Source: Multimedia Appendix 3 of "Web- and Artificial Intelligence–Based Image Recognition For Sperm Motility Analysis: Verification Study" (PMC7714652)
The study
The authors test a home semen-testing system (Bemaner), in which a microscope and microfluidic module is fitted to a smartphone and videos are uploaded to a cloud server for automated analysis. They compare the algorithm's sperm concentration and motility values with grades given by a male-fertility expert to 47 deidentified videos.

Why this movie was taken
It is one of six example clips illustrating the expert's grading scale, which runs from 0 (no areas of motile sperm in the field) to 5 (motile sperm over almost the whole field). Human semen, liquefied for 30 minutes, is held between two biochip cups in a space 10 micrometres deep, designed to hold a single layer of sperm. It is a single-panel view through the device; no stain or fluorescent marker is mentioned. Donor details, magnification, frame interval and scale are not given, and there is no printed clock or scale bar.

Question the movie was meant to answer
Are there motile sperm in this field of view, and if so, how much of the field do they occupy?

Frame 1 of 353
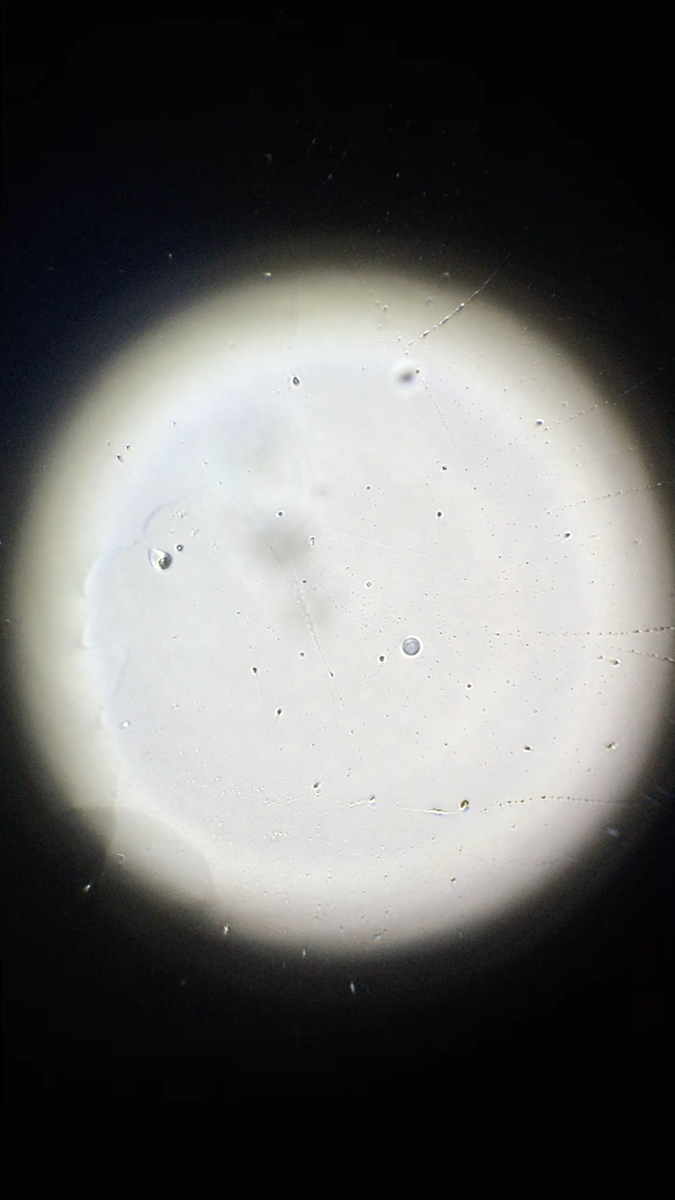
This is liquefied human semen, held in a gap 10 micrometres deep so that sperm lie in roughly one layer. Each sperm has a compact head carrying condensed DNA, a midpiece packed with mitochondria, and a long flagellum. Dynein motors slide the flagellum's microtubules past one another using ATP, and the resulting bending waves push the cell forward. Liquefaction matters because the fresh coagulum, a semenogelin gel, traps sperm until prostate proteases, chiefly PSA, cut it apart (PMC5593825). The clip asks whether any sperm here are swimming, and over how much of the field.

At the start the sample is sparse. A few well-separated cells can be recognised as sperm by a small refractile head with a fine tail, including a small group in the lower left-centre of the lit area; their tails look nearly straight or gently curved. Another, beside the large round body near the centre, trails a very faint curved tail. Many smaller dots have no visible tail and could be detached heads, residual droplets or debris. The round body is about three sperm heads across and shows a paler inner disc, so it is probably a leukocyte or immature germ cell rather than a droplet, though only a stain could tell. The beaded lines may be mucus strands or marks on the chip. A single frame cannot separate live, resting or dead sperm, so motility is still open.

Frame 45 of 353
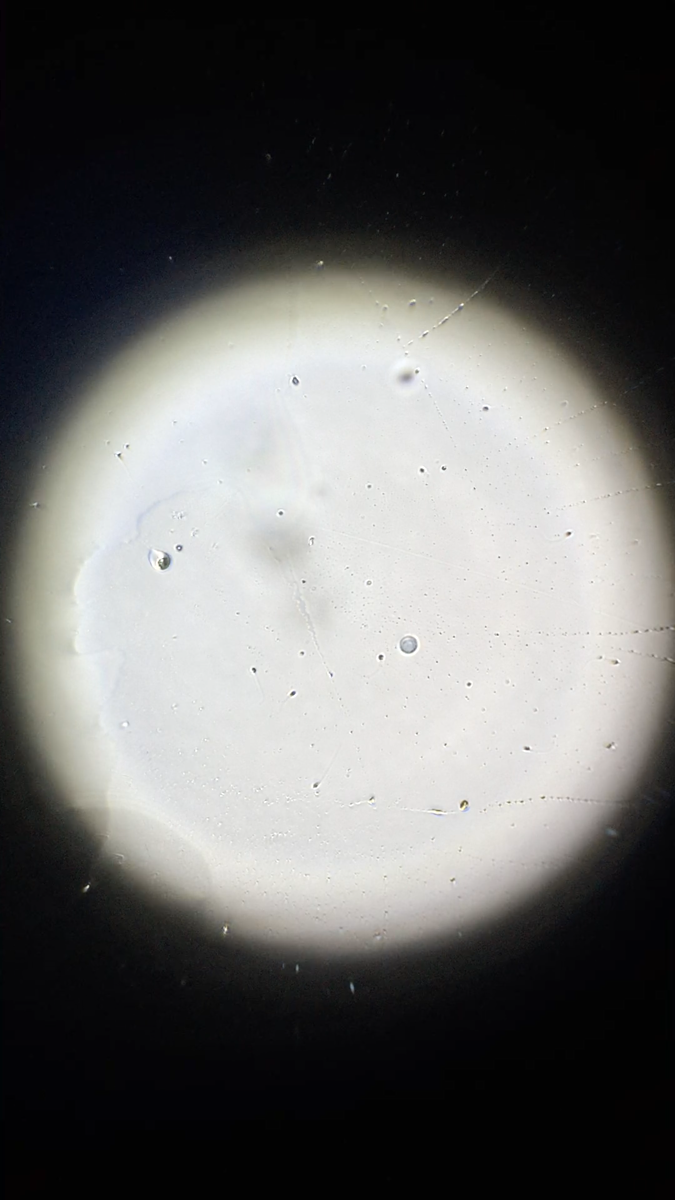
A few sperm are swimming progressively, so the answer to the motility question is yes, though only for a minority of the cells. In the lower left-centre group, one sperm advances steadily away from two tailed neighbours that stay put. Elsewhere, one sperm crosses toward the upper centre, another heads left across the upper right, and one moves right along the upper rim while a second rim sperm comes down and left toward it. These paths diverge and progress steadily, whereas passive flow would carry neighbours together. The path lengths differ more than twofold, probably reflecting differences in flagellar beat, energy supply or contact with the chip surface. The slowest swimmer's tail changes its curve from one frame to the next while its neighbours' tails keep their shape, so part of the beat is visible.

The tailed cells that stay put may be dead, immotile or stuck to the chip; these frames cannot say which. The round body shifts only slightly toward the left fluid edge, which creeps outward, so it probably rides a weak flow as the liquid spreads. That drift is too small to explain the swimmers.

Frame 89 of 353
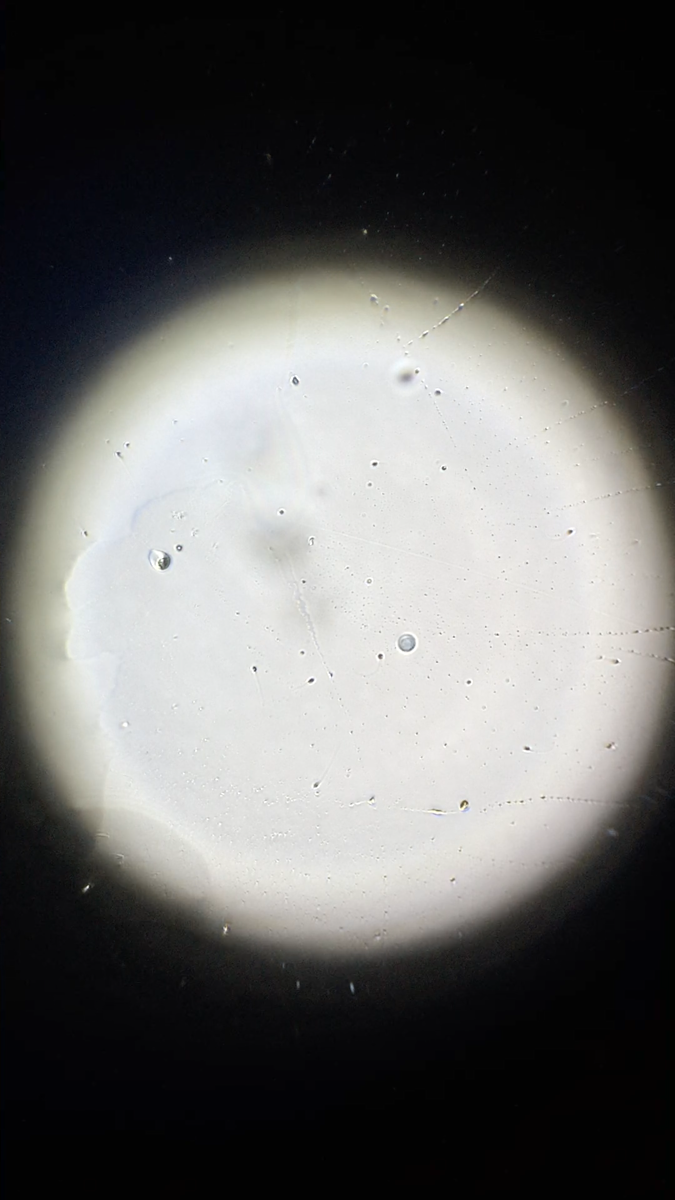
Progressive swimming continues, carried by the same few sperm. The two in the upper field both head left at similar rates, one of them leaving behind a dot that had been beside it and stays put. At the upper rim, one sperm keeps going up and to the right, while the second heads left, skims past a stationary particle and begins to turn upward. The sperm in the lower left-centre group still advances between its stationary tailed neighbours, covering less than half the distance of most others. Its head rocks from side to side only about once every four to five frames, against nearly every second frame in the upper-field swimmers, so its slower pace probably comes largely from a slower beat; a beat faster than the frames can follow would be misread, and surface drag may also contribute.

Another swimmer comes in from the left, moving toward the creeping edge, against the edge's own outward motion. Since it swims outside that line, liquid must lie on both sides, so my earlier picture of the edge as the limit of spreading liquid looks wrong; it may be an internal boundary or film. The round body and the loose particles barely creep, so bulk flow remains too weak to explain these paths. Motility is sparse and scattered.

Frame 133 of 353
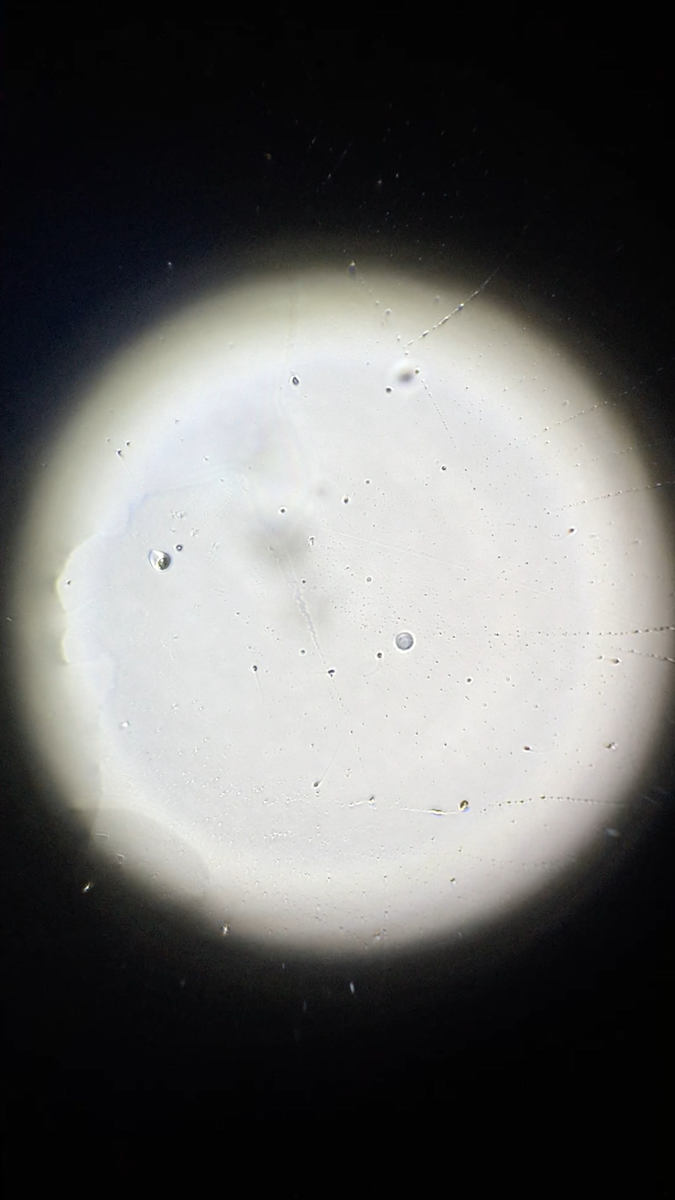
Motility remains sparse but persistent: the swimmers seen earlier keep propelling themselves. The second sperm at the upper rim, having skimmed past a particle that stays behind, now curves from up and left to nearly straight up. Below it, the two sperm in the upper field still go left, but one now angles downward, so their paths separate as expected for independently beating cells rather than carried ones.

The slow sperm of the lower left-centre group advances in small, regular steps until its head overlaps the stationary dot at the end of the beaded line. The frames cannot show whether they touch or only overlap.

The sperm from the left crosses the creeping edge, then bends toward its bulging margin. Crossing unhindered supports the edge not being the limit of the liquid; it may be a film at another depth. The curve may reflect an asymmetric flagellar beat or surface steering, both known in human sperm. Most other tailed cells have not moved.

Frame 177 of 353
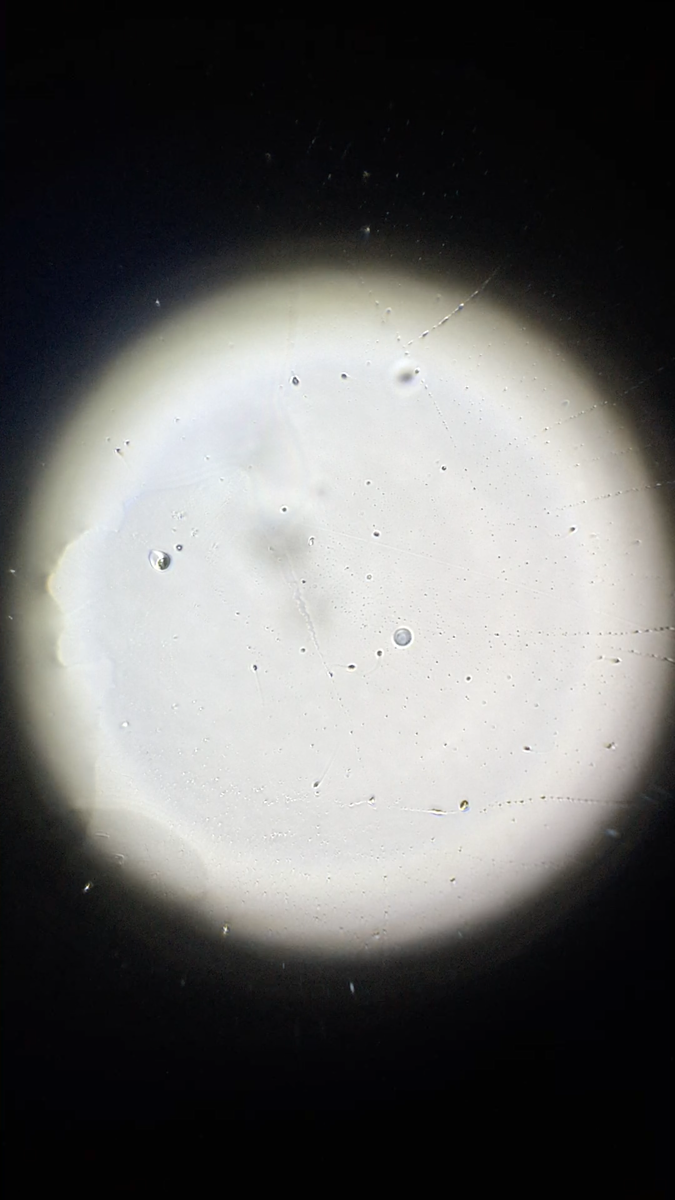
A sperm that had sat still in the dim upper-left margin starts to swim. It stays in one place, shifting by less than a head length, until about frame 130, then moves off down and left and soon reaches a pace close to the others. It may have pulled free of the chip or resumed beating; either way, a stationary sperm here is not necessarily dead.

The cells already moving keep much the same pace, and several steer through wide turns. The sperm that came in from the left has doubled back, crossing the bulging margin outward and then bending upward. The one that had begun to angle down in the upper field now runs down and to the right, turning in the opposite sense, and the second rim sperm bends from upward toward the right. Such arcs probably come from asymmetric flagellar bending, since drift would not send cells along opposing curves; surface steering also remains possible. The other upper-field swimmer keeps to a nearly straight leftward path.

The slow sperm of the lower left-centre group has passed the dot at the end of the beaded line and leaves it behind, so any contact was not lasting adhesion. The tailed neighbours stay put and the round body creeps only slightly, so motility remains real but confined to scattered cells.

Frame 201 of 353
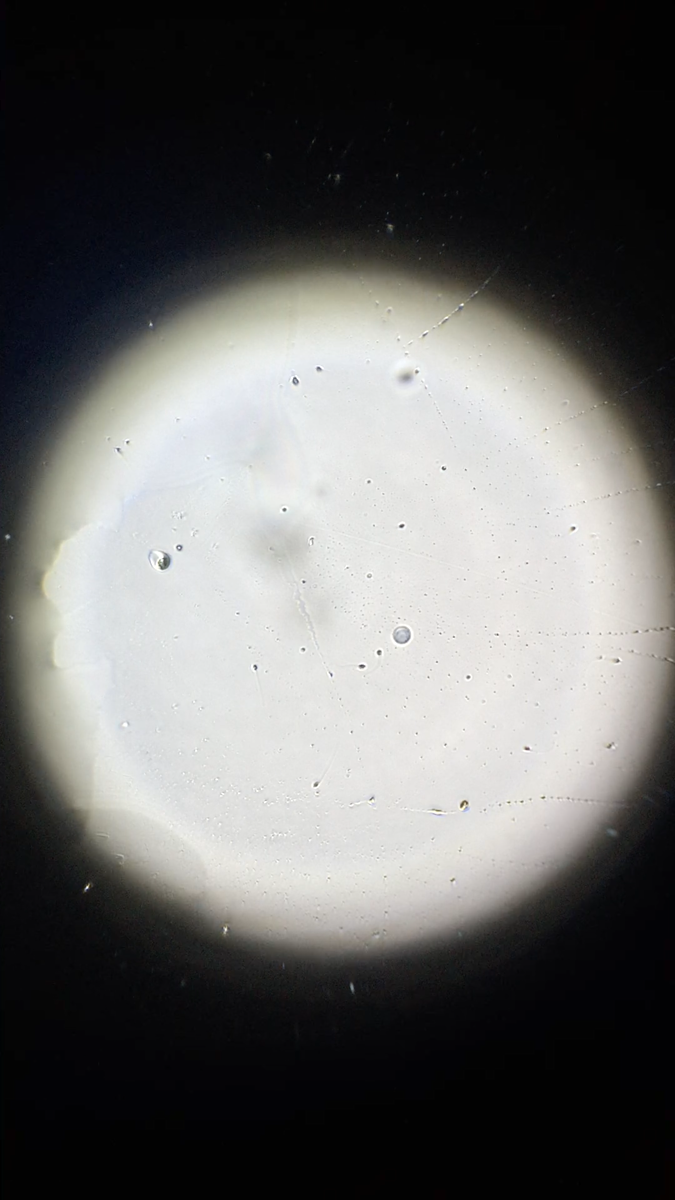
The scattered swimmers keep their flagella running without a visible pause, and the upper-field sperm that had turned down and to the right now heads right and increasingly upward, having nearly reversed its earlier leftward course. The sperm beyond the bulging margin now swims almost straight upward, the fastest of the cells followed here. Its turn has the same sense as that of the second rim sperm, which now runs right, and the opposite sense to the upper-field cell's. The cells may circle on opposite walls of the thin gap, where turning sense appears reversed. They may instead lie with opposite faces of the head upward: in mouse sperm that do not roll, that alone sets the sense of the circle (PMC4354980).

The other upper-field swimmer closes on a stationary particle, still heading left. In the dim upper-left margin the sperm that recently set off moves steadily down and left, so motile cells also occur outside the bright area.

The slow sperm of the lower left-centre group moves on at under half the pace of most others, leaving its stationary neighbours. The round body barely creeps, so motility still comes from few, widely spaced cells.

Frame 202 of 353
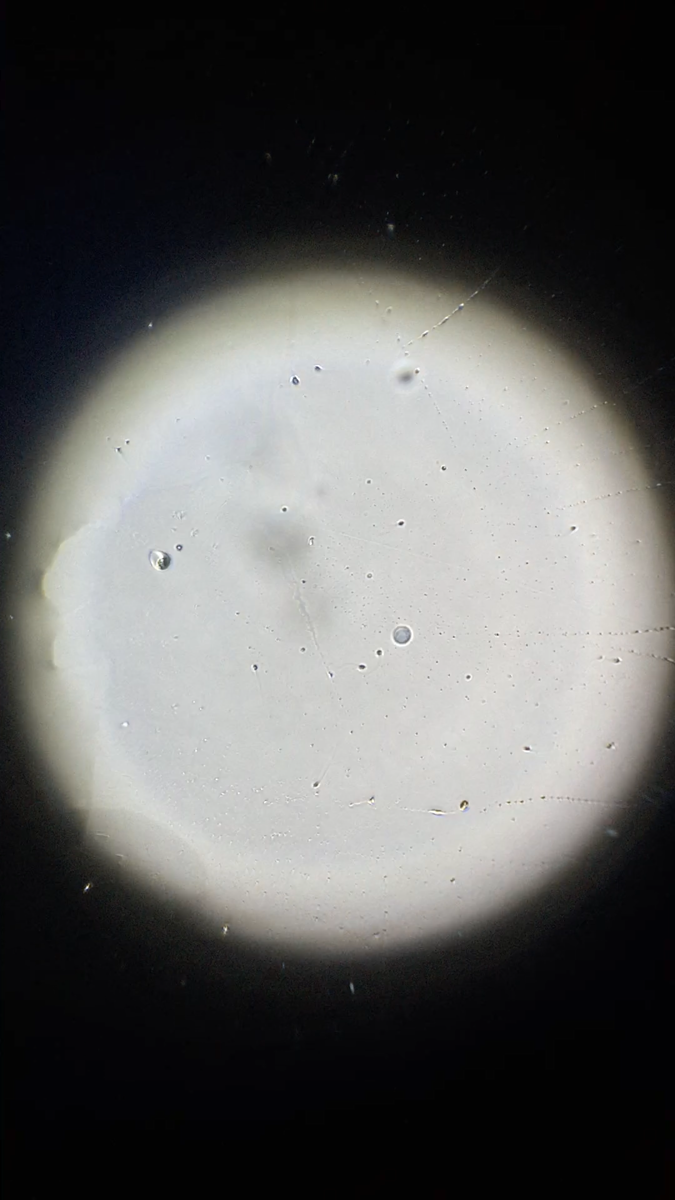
Little happens over this single-frame step. The cells already known to swim make only tiny moves in line with their earlier courses: the sperm beyond the bulging margin edges upward, and the one nearing the stationary particle edges left. The upper-field sperm that had turned around now shifts mostly upward rather than right. That could be its arc tightening, or the side-to-side swing of the head that accompanies flagellar beating in human sperm; one step cannot distinguish them.

The slow sperm that passed the end of the beaded line barely advances, too little to call a change in speed. Its tailed neighbours and the round body hold their positions, so no bulk flow is evident. The whole field dims together, stationary material included, so this is a change in exposure or lighting rather than in the cells. The estimate of sparse, scattered motility stands.

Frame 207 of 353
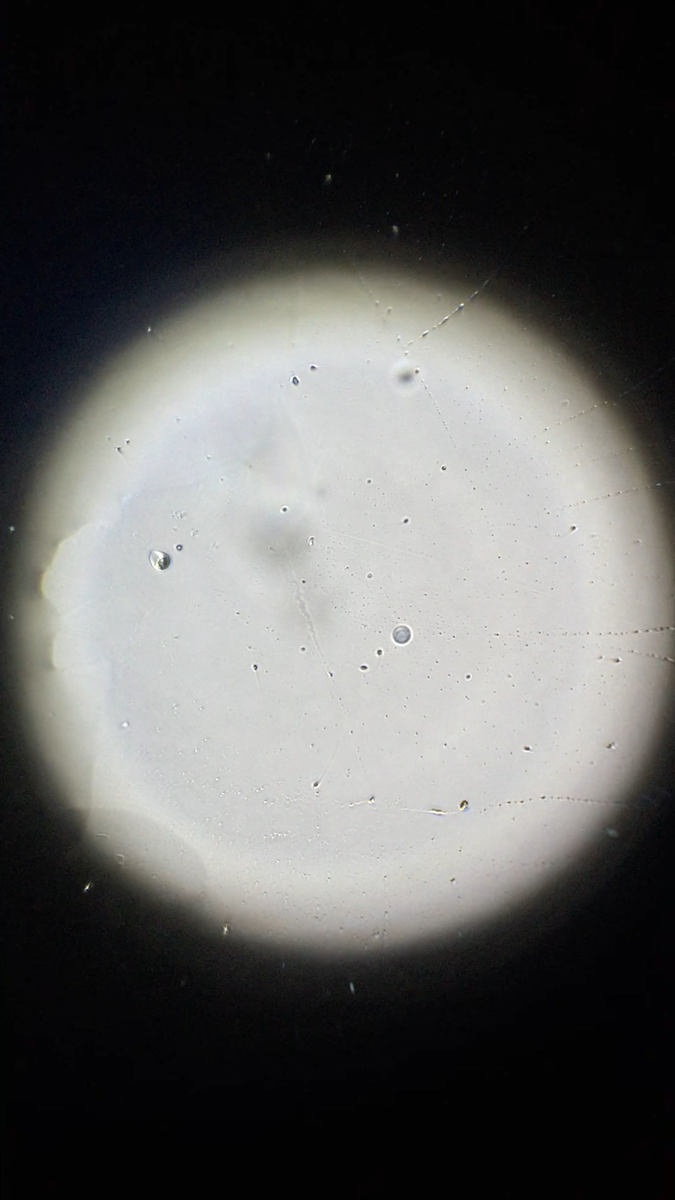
The motile sperm keep swimming steadily, with no stalls. The upper-field sperm that had turned around climbs diagonally, up about as much as right. Its head steps alternately mostly upward and mostly rightward from frame to frame, about a smoothly curving path. Fixed particles show no such alternation, so this is the head swinging against the flagellar beat rather than measurement noise, while the underlying arc keeps turning upward.

The sperm beyond the bulging margin, still among the fastest, now angles up and to the right. It has therefore kept bending in the same sense, opposite to the upper-field sperm's turn. Such persistence fits a lasting asymmetry in the flagellar beat or steering by a chip surface, but does not choose between them.

The other upper-field swimmer still nears its stationary particle, and two sperm at the upper rim move apart in nearly opposite directions, which a shared flow would not produce. The slow sperm creeps toward a stationary sperm beside the round body, recognisable by its faint curved tail, at about half the pace of the others. Motility remains sparse and scattered.

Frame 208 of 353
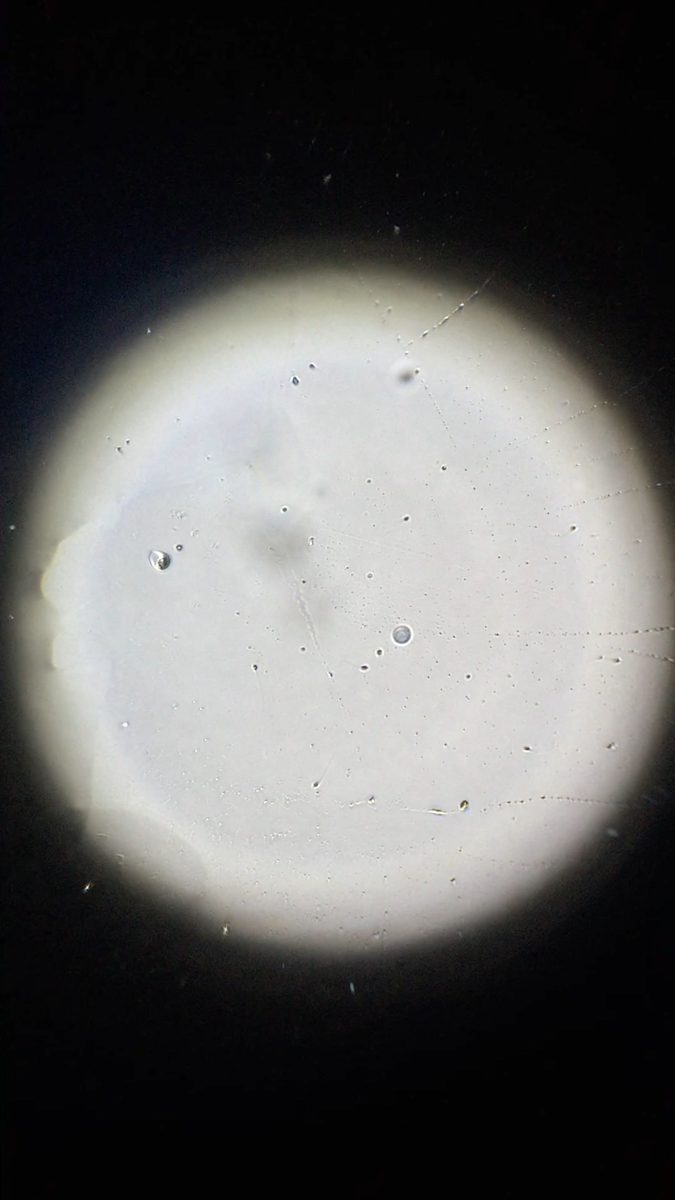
The sperm remain under power, but a single frame allows only small steps. The upper-field sperm that had turned around shifts almost straight up, although its recent course was diagonal, up and to the right. Nearby particles, the round body and the stationary tailed cells hold their positions, so neither flow nor a camera shift moved it. This is another of the sideways steps that alternate with forward ones in this cell, as expected of a head swinging against the flagellar beat.

The slow sperm near the round body barely advances, but its faint trailing flagellum takes a different shape from the bend it had a frame earlier, while the tail of an immotile sperm low in the field keeps its line. That fits an active beat, though the far end of the tail is at the limit of what can be resolved. The other upper-field swimmer edges toward its stationary particle. Motility remains limited to a few scattered cells.

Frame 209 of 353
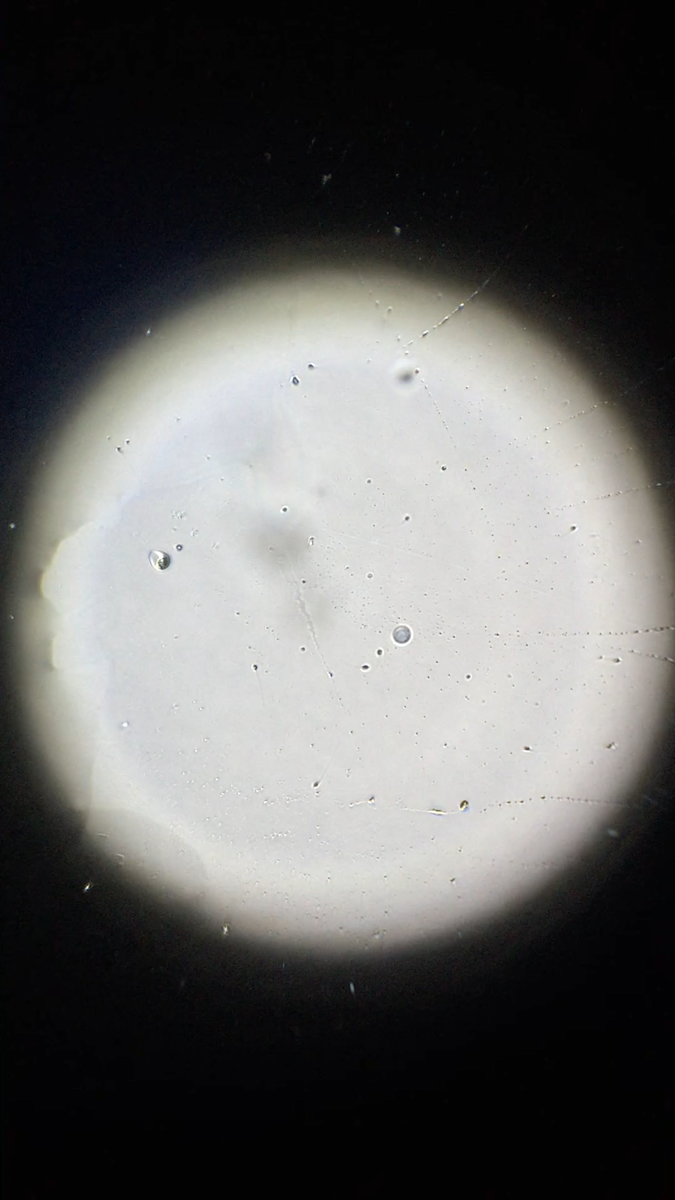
The swimmers keep driving themselves forward, and the upper-field sperm that had turned around now steps mainly right again after its nearly vertical step. This back-and-forth is the head swinging with each flagellar beat: in human sperm the head wiggles at the beat frequency (PMC8249298), and here the sideways swing is several times larger than any jitter of the fixed particles. The frames come barely fast enough to follow it, so the true beat rate cannot be read from this cell. Beneath the swing its path still curves gently upward.

The slow sperm also edges right, below the stationary sperm beside the round body, while that cell and the body hold still, so its own flagellum is the source of movement. Its tail bends differently again from a frame ago. The far end of even an immotile tail fades at times through image compression, so tail length is unreliable here, but the shape near the head is not. The sperm beyond the bulging margin inches upward, and motility remains sparse.

